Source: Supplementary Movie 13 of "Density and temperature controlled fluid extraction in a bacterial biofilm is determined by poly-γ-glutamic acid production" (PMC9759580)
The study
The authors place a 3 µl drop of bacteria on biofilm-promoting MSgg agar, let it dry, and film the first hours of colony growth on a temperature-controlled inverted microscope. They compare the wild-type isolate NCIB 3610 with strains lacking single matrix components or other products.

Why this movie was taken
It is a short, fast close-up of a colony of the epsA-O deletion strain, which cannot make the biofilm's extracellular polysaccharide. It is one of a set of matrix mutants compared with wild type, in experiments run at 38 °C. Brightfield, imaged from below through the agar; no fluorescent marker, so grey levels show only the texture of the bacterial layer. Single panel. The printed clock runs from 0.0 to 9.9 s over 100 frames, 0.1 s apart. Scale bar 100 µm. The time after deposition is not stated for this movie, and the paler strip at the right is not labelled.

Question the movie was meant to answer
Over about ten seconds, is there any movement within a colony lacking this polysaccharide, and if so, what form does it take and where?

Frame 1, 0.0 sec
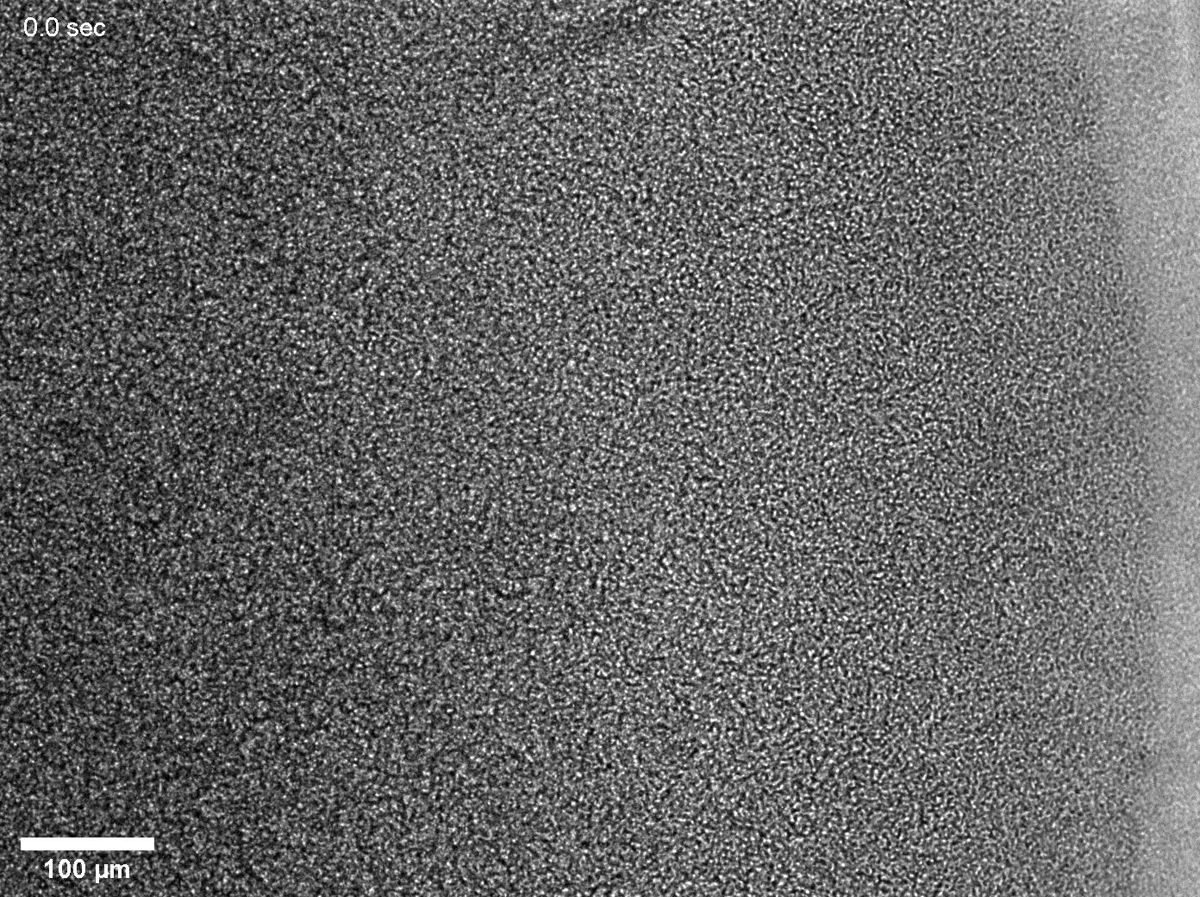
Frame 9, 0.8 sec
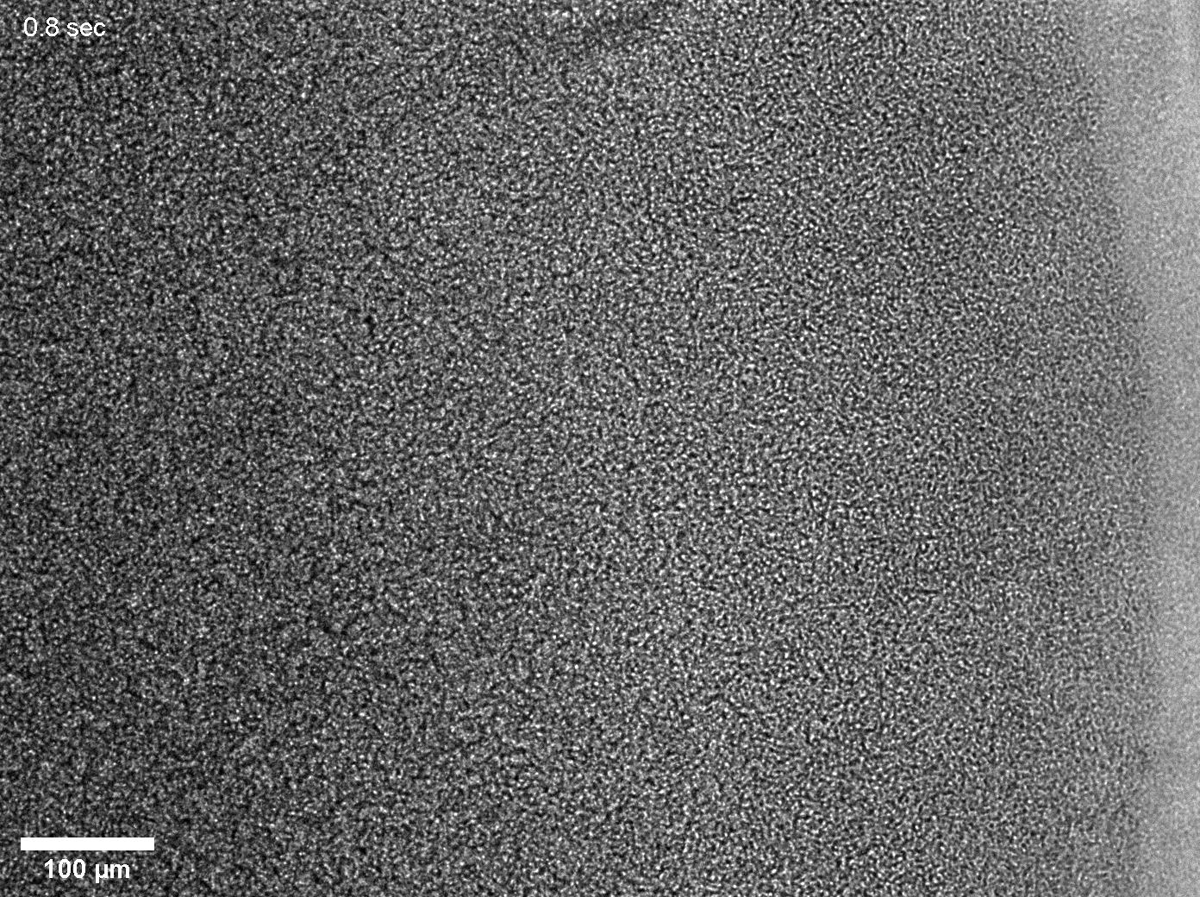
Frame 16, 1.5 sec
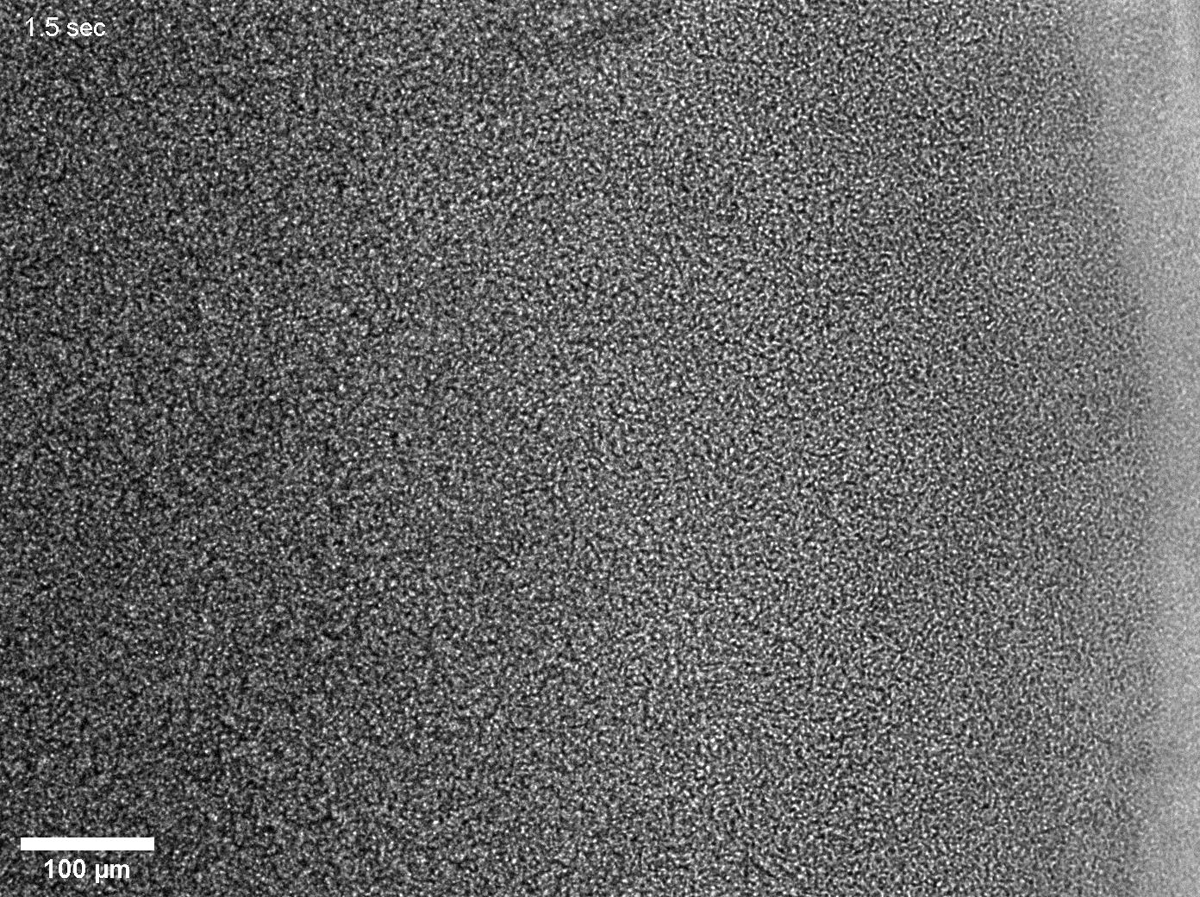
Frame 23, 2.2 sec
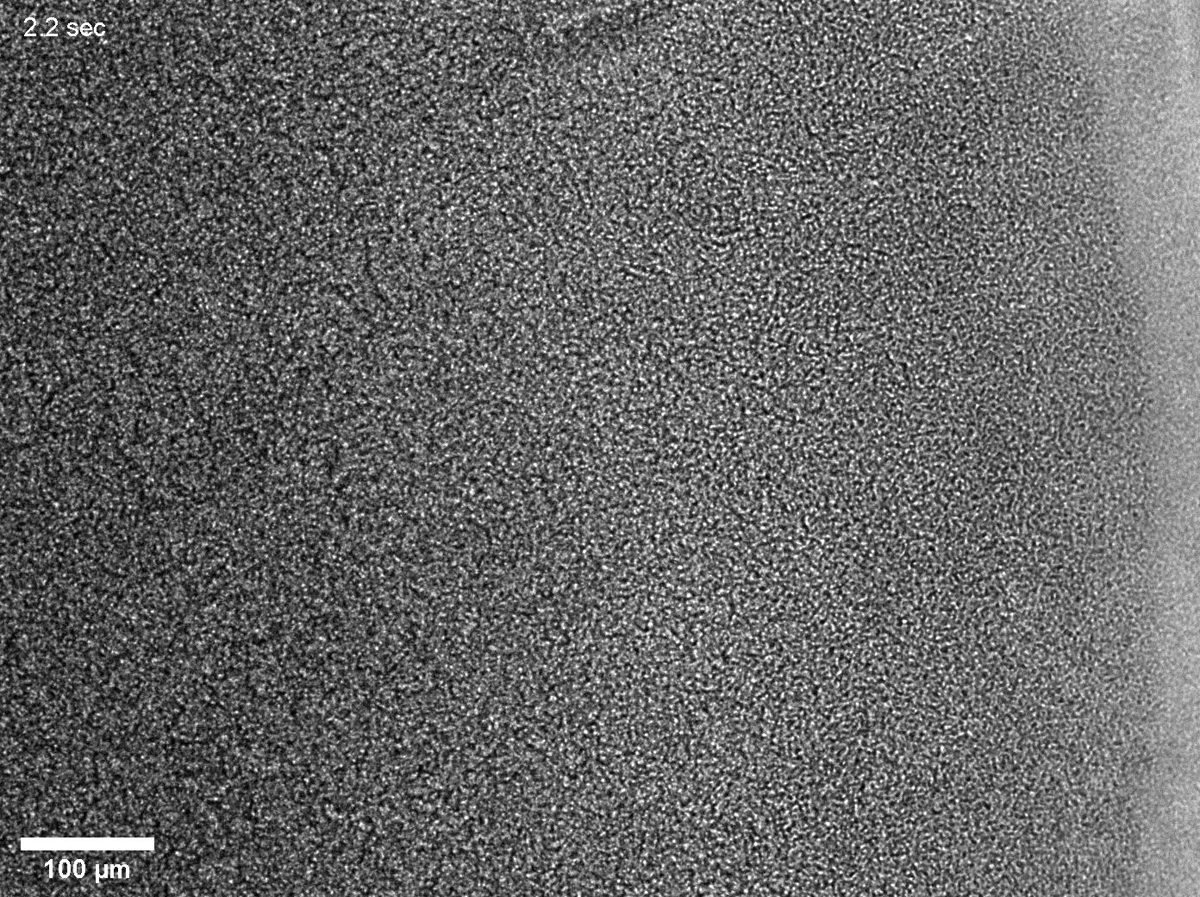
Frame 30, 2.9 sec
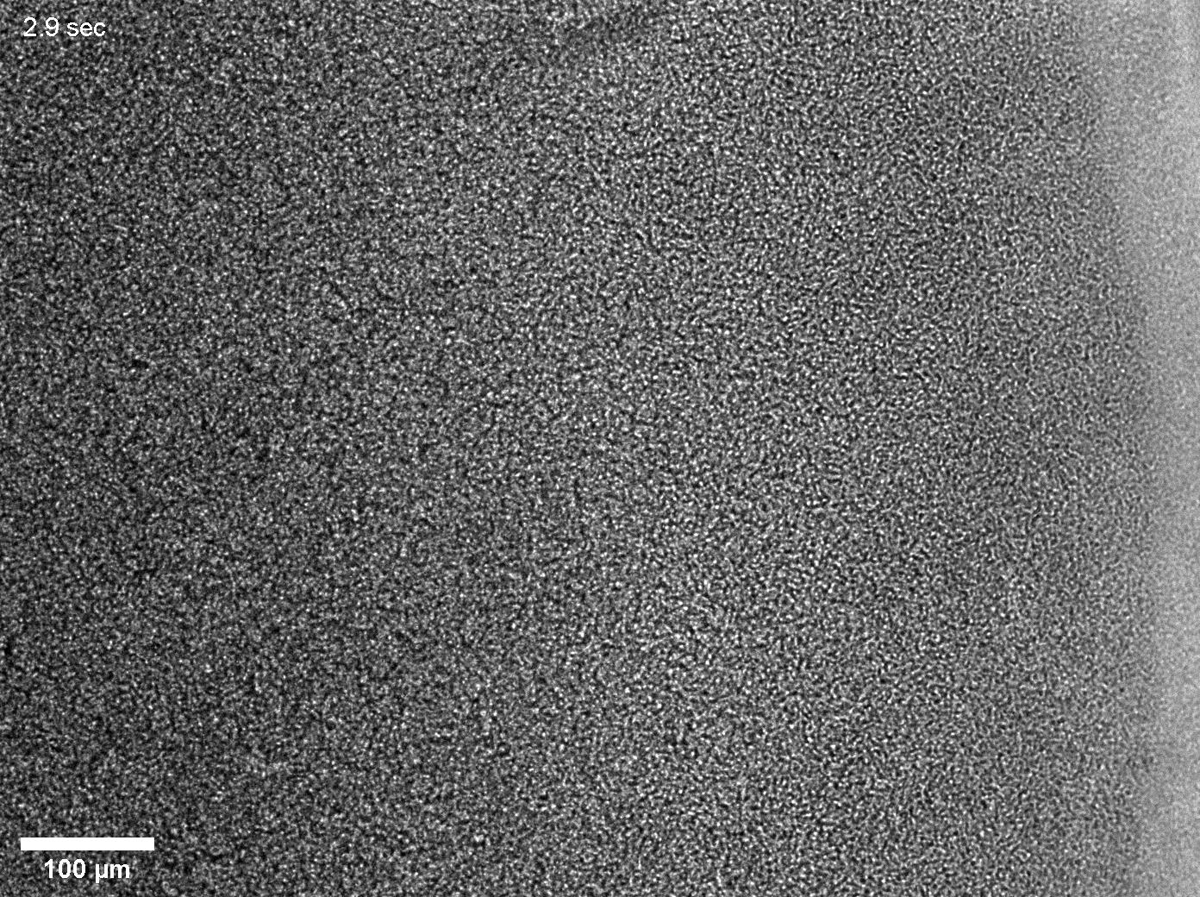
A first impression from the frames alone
A colony lacking epsA-O polysaccharide sustains turbulence-like collective flow on biofilm-promoting agar. Seen: groups of grains travel together as streams (about 13-15 µm/s) and whirls about 30-40 µm across. Both senses of rotation occur, often as opposed pairs, and there is no slowing over 9.9 s. Established: dense swimming B. subtilis form vortices and jets like these. Inference: in this medium and strain the population is a wet, flagella-stirred fluid. TasA fibres and BslA, if made here, do not lock it. Deleting epsA-O removes both the polysaccharide and the EpsE motor clutch, so the operon could matter by loosening the layer or by leaving more swimmers. It could also be irrelevant, if wild type does the same at this age.

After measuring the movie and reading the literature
Swirling bacterial flow, already mapped by the authors
A bacterial colony lacking its main sugar matrix swirls like a stirred fluid near its edge, but the authors report and map this themselves, and a normal colony they filmed swirls in the same way.

What cannot be tested comes first: the movies opened include no non-motile epsA-O strain, no clutch-dead epsE mutant and no age-matched wild type. Cause in this movie therefore rests on the authors' other experiments.

The swirling itself is real. In this one colony, a band 50-300 µm inside the margin moves at 5-6.4 µm/s on average, above 4 µm/s in 99 of 99 frame pairs. The strip outside is nearly still, nothing drifts as a whole, and imposed swirls are recovered at 79-93% of true speed. Velocity reverses over about 30 µm, both senses are equal (172 and 183 cores), and there is no slowing. Of 241 neighbouring cores, 199 have opposite sense, against 120 by chance, although the method favours this. The reader's whirl size, opposed pairs and steadiness hold. The quoted 13-15 µm/s is only the fastest few per cent, and the interior also moves, at about 2 µm/s.

Wild type answers the main question about the deletion. In raw Movie 2, a wild-type colony has a static rim and, inside it, two-signed swirls above 4 µm/s in 99 of 99 pairs. So the deletion is not required. Equality of speed is less sure. Unfiltered means are 5.7 in the mutant and 5.3 in wild type, but keeping only good matches gives 5.6 and 4.5, and the authors' own wild-type histogram is slower. The operon may have a modest effect on speed.

The best explanation is the authors': liquid drawn from the agar, attributed to PGA, is stirred by flagella. Their motB cells form no vortices and move at about 0.1 µm/s, and pgsB strains, with or without epsA-O, lack the plateau that marks fluidisation. Against the PGA step, high quantities were detected at 50 °C but not at 38 °C. What the deletion clearly changes is reach: about 2,500 µm against 300-450 µm, three experiments each. EpsE is a clutch encoded in this operon, but arrest of motility happens without it.

The finding is in the source paper. The text cites this movie for active turbulence, and Movie 14 is a vector map of this recording, matching my speed field at r = 0.80 in the same frame and 0.1 a second away. What the text leaves unsaid is a threefold fall in speed from edge band to interior, seen in 46 of 46 rows of one colony and visible in Movie 14. Thickness, oxygen or optics could cause it; this was not tested.

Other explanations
1. Drift, vibration or compression artefact (below 1%). Against: still adjacent strip, no net translation, synthetic control passes.
2. Passive advection by liquid entering or evaporating (about 5%). For: fluid does enter. Against: the front moves beads at about 2.5 µm/min, over 100 times slower than the band, and motB lacks vortices.
3. Loss of the EpsE clutch leaves more swimmers and is the main cause (about 6%). For: EpsE is encoded in this operon and stops flagella; the mutant is somewhat faster than wild type once poor matches are removed: 5.6 against 4.5 µm/s at match above 0.6, and the authors' wild-type histogram is slower. Against: wild type carrying EpsE still forms the swirls, and motility arrest occurs without the operon. A quantitative effect is not excluded.
4. Polysaccharide loss loosens the layer. As a requirement for turbulence: contradicted by wild type. As a modifier of speed: untested. For spatial extent: supported by the authors, about 2,500 µm in epsA-O against 300-450 µm.

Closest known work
Nearest: PMC9759580 (opened): same recording, phenomenon, PIV and conclusion. Left over: only the edge-to-interior speed fall, which its Movie 14 displays but its text does not describe.
PMC3000366 (opened, passages): EpsE is both EPS enzyme and flagellar clutch, separable by mutation; same operon, but no flow in colonies measured in the passages read.
PMC11481389 (opened, passages): E. coli active turbulence, where vortex size scales with the square root of layer height; other species, chamber.
PMC6203773 (abstract only): turbulence-like collective swimming of B. subtilis, organised by pillars.
PMC4613199 (abstract only): flow mapped in the fluid layer over a B. subtilis swarm colony; not a biofilm medium.

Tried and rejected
Drift and duplicated frames: rejected. Distant-frame control: match only 0.27-0.31 in the colony with meaningless 40-55 µm/s vectors. Slowing and handedness: none. Still interior: rejected. My first claim that wild type swirls about as fast: narrowed. Unfiltered means are 5.7 and 5.3 µm/s, but wild-type matching is poorer (60% of vectors above 0.6, against 98%), and filtering gives 5.6 against 4.5, or 5.2 against 3.9 at 0.7. Filtering also removes fast motion, so neither pair is decisive. Wild-type velocity memory is also shorter: 0.57 after 0.1 s against 0.90, probably in part from noise. EpsE as a necessary cause: not needed.

